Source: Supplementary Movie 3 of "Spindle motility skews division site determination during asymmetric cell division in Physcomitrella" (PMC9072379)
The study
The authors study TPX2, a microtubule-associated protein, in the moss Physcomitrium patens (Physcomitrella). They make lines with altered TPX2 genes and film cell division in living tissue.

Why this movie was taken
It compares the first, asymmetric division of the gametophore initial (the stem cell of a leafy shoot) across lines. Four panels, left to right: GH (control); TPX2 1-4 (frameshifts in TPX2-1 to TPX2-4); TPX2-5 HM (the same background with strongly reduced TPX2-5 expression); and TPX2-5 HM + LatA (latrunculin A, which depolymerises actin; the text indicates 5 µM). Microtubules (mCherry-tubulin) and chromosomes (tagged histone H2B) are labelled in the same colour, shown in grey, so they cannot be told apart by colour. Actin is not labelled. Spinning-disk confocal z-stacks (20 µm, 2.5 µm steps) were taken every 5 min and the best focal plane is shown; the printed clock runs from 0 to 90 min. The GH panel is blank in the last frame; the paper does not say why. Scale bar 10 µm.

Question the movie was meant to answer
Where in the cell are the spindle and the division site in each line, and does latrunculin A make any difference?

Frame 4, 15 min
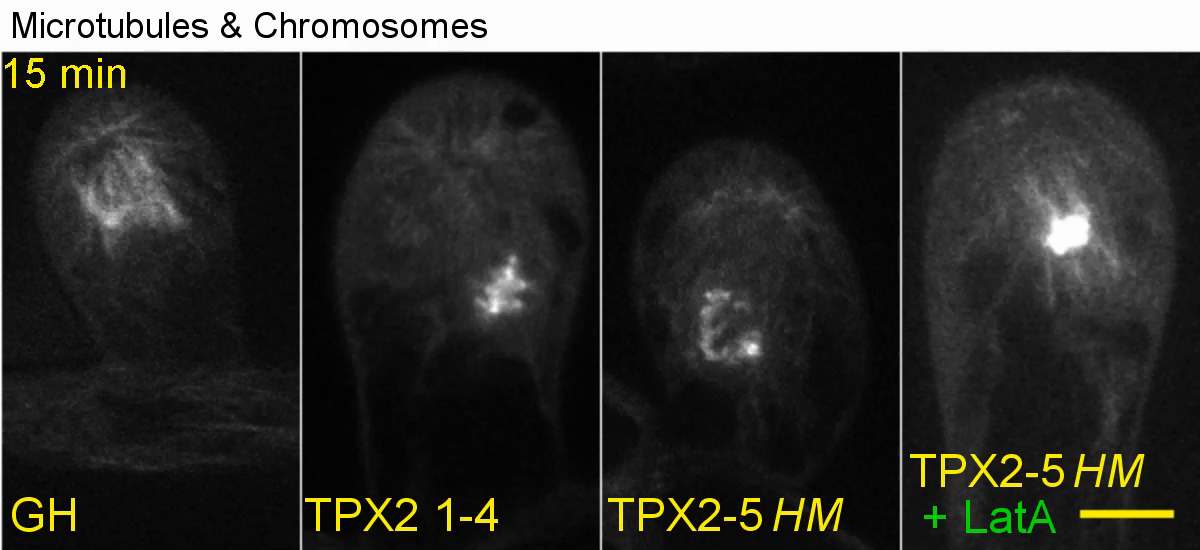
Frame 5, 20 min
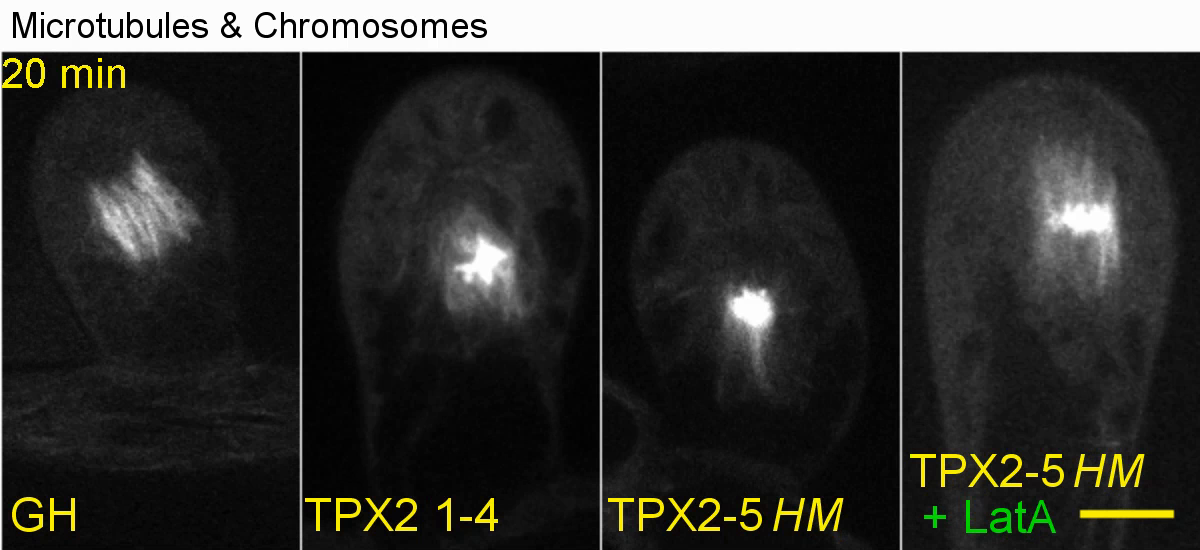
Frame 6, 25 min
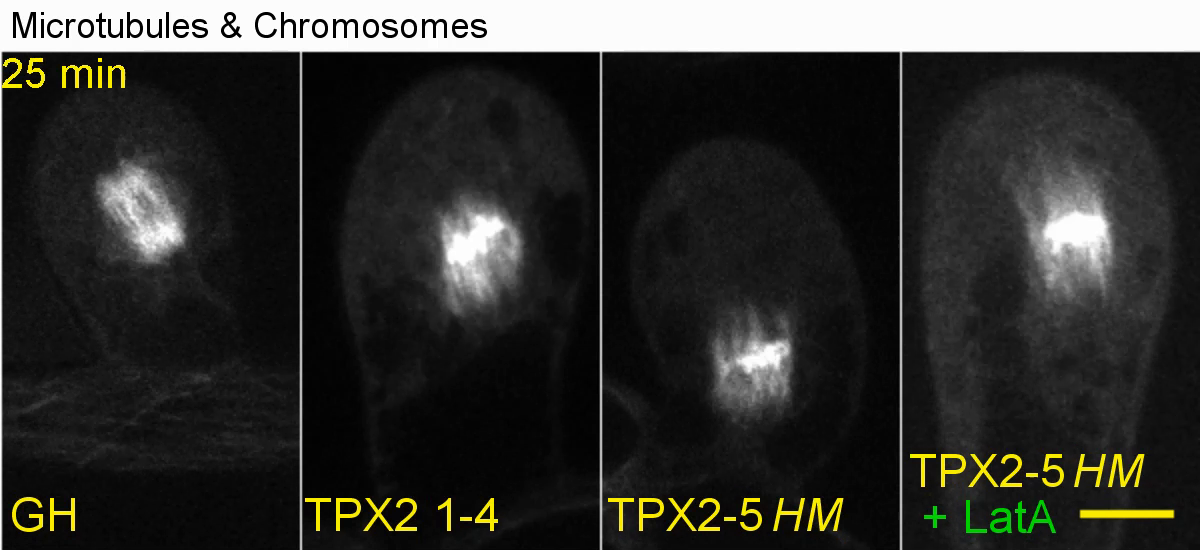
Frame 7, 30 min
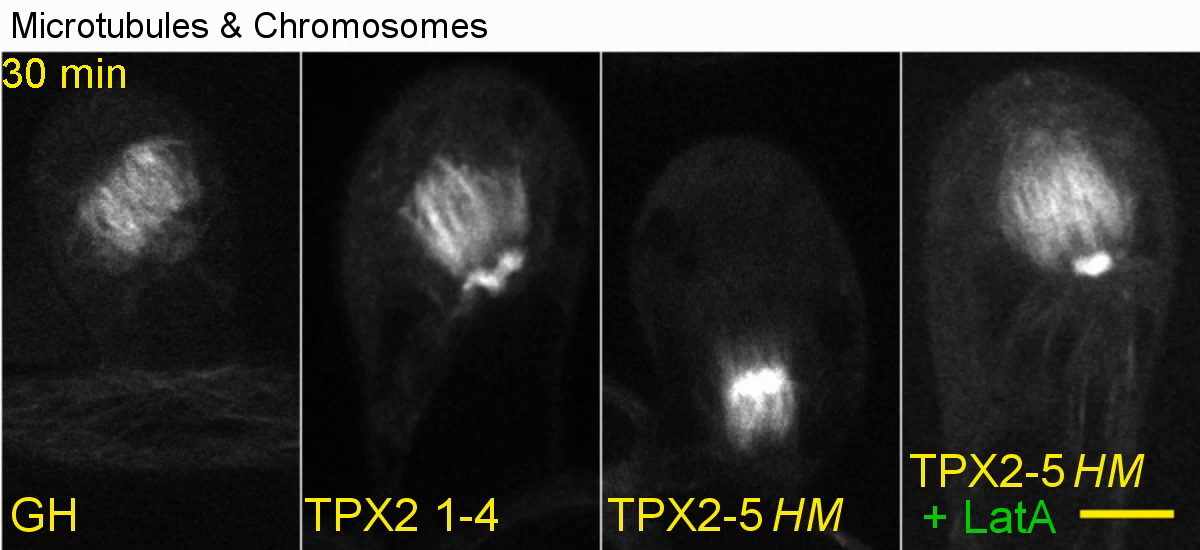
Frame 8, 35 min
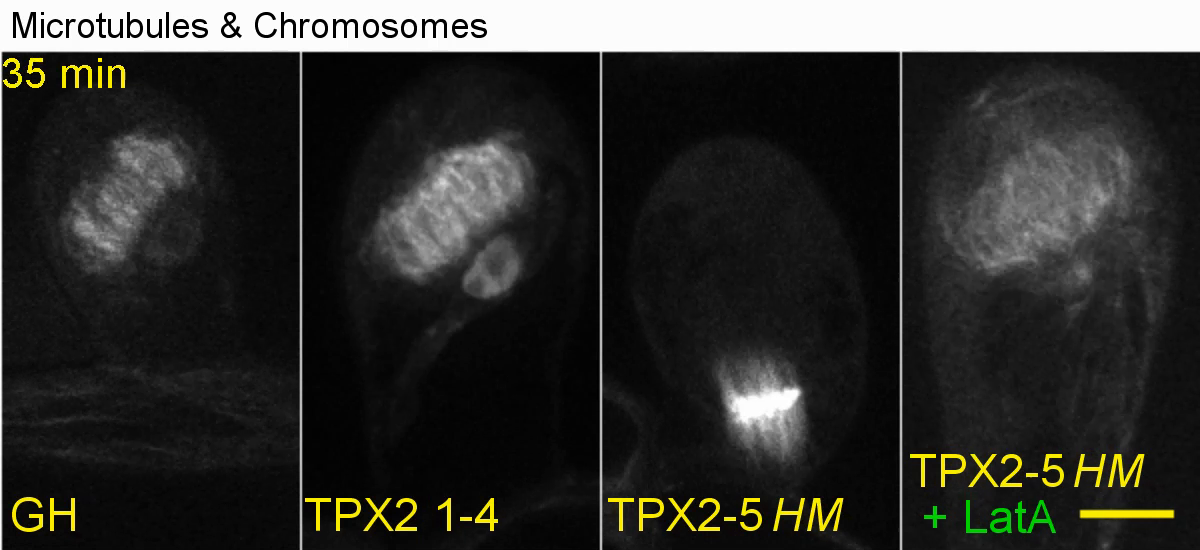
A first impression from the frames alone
One-sided basal fibres precede the spindle's basal jump. Seen: at 20 min the HM chromosome clump carries fibres mainly on its basal side. In the next 5 min it moves about 5 µm basally, its largest step, and the spindle occupies the region those fibres had reached. Inference: a transiently one-sided spindle may be the state in which a basal pull acts, with low TPX2 allowing one half to lag. The fibres could instead result from a pull already under way.

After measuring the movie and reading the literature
Early spindle fibres do not predict basal jump
In one moss mutant cell the chromosomes briefly sit near the top of a still-forming spindle with fibres below them just before a jump toward the base, but only 2 of 4 such cells show lopsided fibres before their first large move, so the lopsidedness is not shown to drive it.

The test that would settle this, fast 3D imaging with separate colours and cutting of the basal fibres, cannot be run on these movies. What they can give is order and counts, and the counts are split.

When moss cells with little TPX2 make the first division of a leafy shoot, their spindle slides toward the cell base, and the paper shows that actin is needed. The first reader noticed that, just before the largest step, the chromosomes carried fibres mainly basally, and suggested that a one-sided spindle is what gets pulled.

The picture is real in this cell. At 20 min the clump has a bright basal tail. The chromosomes then move 5.2, 3.1 and 2.1 µm basally while the cell outline stays still.

Part of the first jump is internal. A dim spindle-sized outline is already present at 20 min, centred on the former nucleus, with the chromosomes about 2 µm apical of its middle. By 25 min they are nearly centred. The outline itself moves 3.6–4.6 µm and then 3.4–3.7 µm, depending on how it is drawn, so about 0.6–1.7 µm of the jump is re-centring.

Does lopsidedness come first elsewhere? In 2 of 4 HM1 cells, yes: this one and Movie 5 cell 1. In the other 2, no: cells 2 and 3 begin their basal travel with near-symmetric or apically weighted signal, and cell 3 grows a clear tail only after moving 3.5 µm. Over 15 intervals, fibre asymmetry did not predict the next step (rho 0.23 for chromosomes, 0.07 for the outline). An apical chromosome offset tracked the next chromosome step, as re-centring would give, but not clearly the next whole-spindle step in HM1 (rho 0.06–0.36).

Evidence against my reading should be stated. Both cells that fit the reader's order had apically placed chromosomes first. The TPX2 1-4 and latrunculin cells, apically weighted at 15 min, next moved apically. Yet the TPX2 1-4 cell kept moving apically after its fibres became mildly basal-weighted. With four HM1 cells, one plane and low resolution in Movie 5, a weak link could be missed.

My best account, about 55%, is an early weak prometaphase spindle seen before its chromosomes centred, superimposed on the known translocation. It fits the published loss of prometaphase microtubules after TPX2 depletion, measured in another tissue. Plane choice or a basal strand could contribute. The printed figure of this cell skips the 20-min frame. Seen: the tail, the off-centre chromosomes, the steps. Untested: any cause.

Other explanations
1. One-sided spindle is the state that gets pulled (the reader's): about 13%. For: order fits in 2 of 4 HM1 cells, and two non-motile cells moved toward their heavier side. Against: 2 of 4 cells jump without it; no relation over 15 intervals; TPX2 1-4 moves the other way from frame 5.
2. Fibres are a consequence of a pull under way: about 10%. For: in Movie 5 cell 3 the +3.5 µm step precedes the clear tail. Against: in the main cell the clump is apical of the old nuclear centre at 20 min, so chromosomes had not yet gone basally.
3. Plane choice hides the apical half at frame 5: about 12%. For: 2.5 µm z-steps, one plane, saturation. Against: a dim apical/lateral envelope is visible in that plane. Cannot be tested without the stack.
4. The tail is a microtubule strand in the basal cytoplasmic bridge: about 10%. For: a basal strand is at the same x one frame earlier; strands also precede apical clump movement in Movie 5 cell 1 (2.0 µm) and in LatA (1.6 µm). Against: the tail is bright and joins the clump.

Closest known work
Nearest: PMC9072379 (source, opened): same movement, direction, actin dependence and prometaphase microtubule weakness; it does not analyse half-spindle asymmetry or chromosome position in the spindle. What is left as new is only a one-frame description, with a similar order in 1 further cell.
PMC1564386 (opened in part): kinesin-5 inhibition in brown algal zygotes gives monasters and spindles displaced toward the rhizoid; similar link of abnormal spindle organisation with biased displacement, but another lineage, a drug and fixed cells.
PMC4171706 (abstract only): myosin VIII and actin guide phragmoplast microtubules in moss and tobacco; later stage.
PMC8077531, PMC4725770 (abstracts only): actin-driven spindle positioning in mouse oocytes and zygotes; no one-sided fibres described there.

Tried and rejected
Stage drift: rejected, apex fixed within 3 px. Duplicate frames: none. My first count of 0 of 3 repeats was wrong: Movie 5 cell 1 fits, so 1 of 3. My first claim of equal whole-spindle steps holds only for some outlines (3.6–4.6 then 3.4–3.7 µm). Fibre asymmetry as predictor: no relation. Chromosome offset as predictor of whole-spindle step: inconclusive in HM1; adding TPX2 1-4 and LatA raises rho to 0.35–0.52 (within-cell p 0.05–0.20), which leans toward the reader. Asymmetry index as a precise number: rejected, sign often depends on settings and is biased by apical cytoplasm and basal vacuole; it does detect the visible case HM frame 5. Movie 6 as a repeat: saturated and collapsing. GH panel: chromosomes not distinguishable.

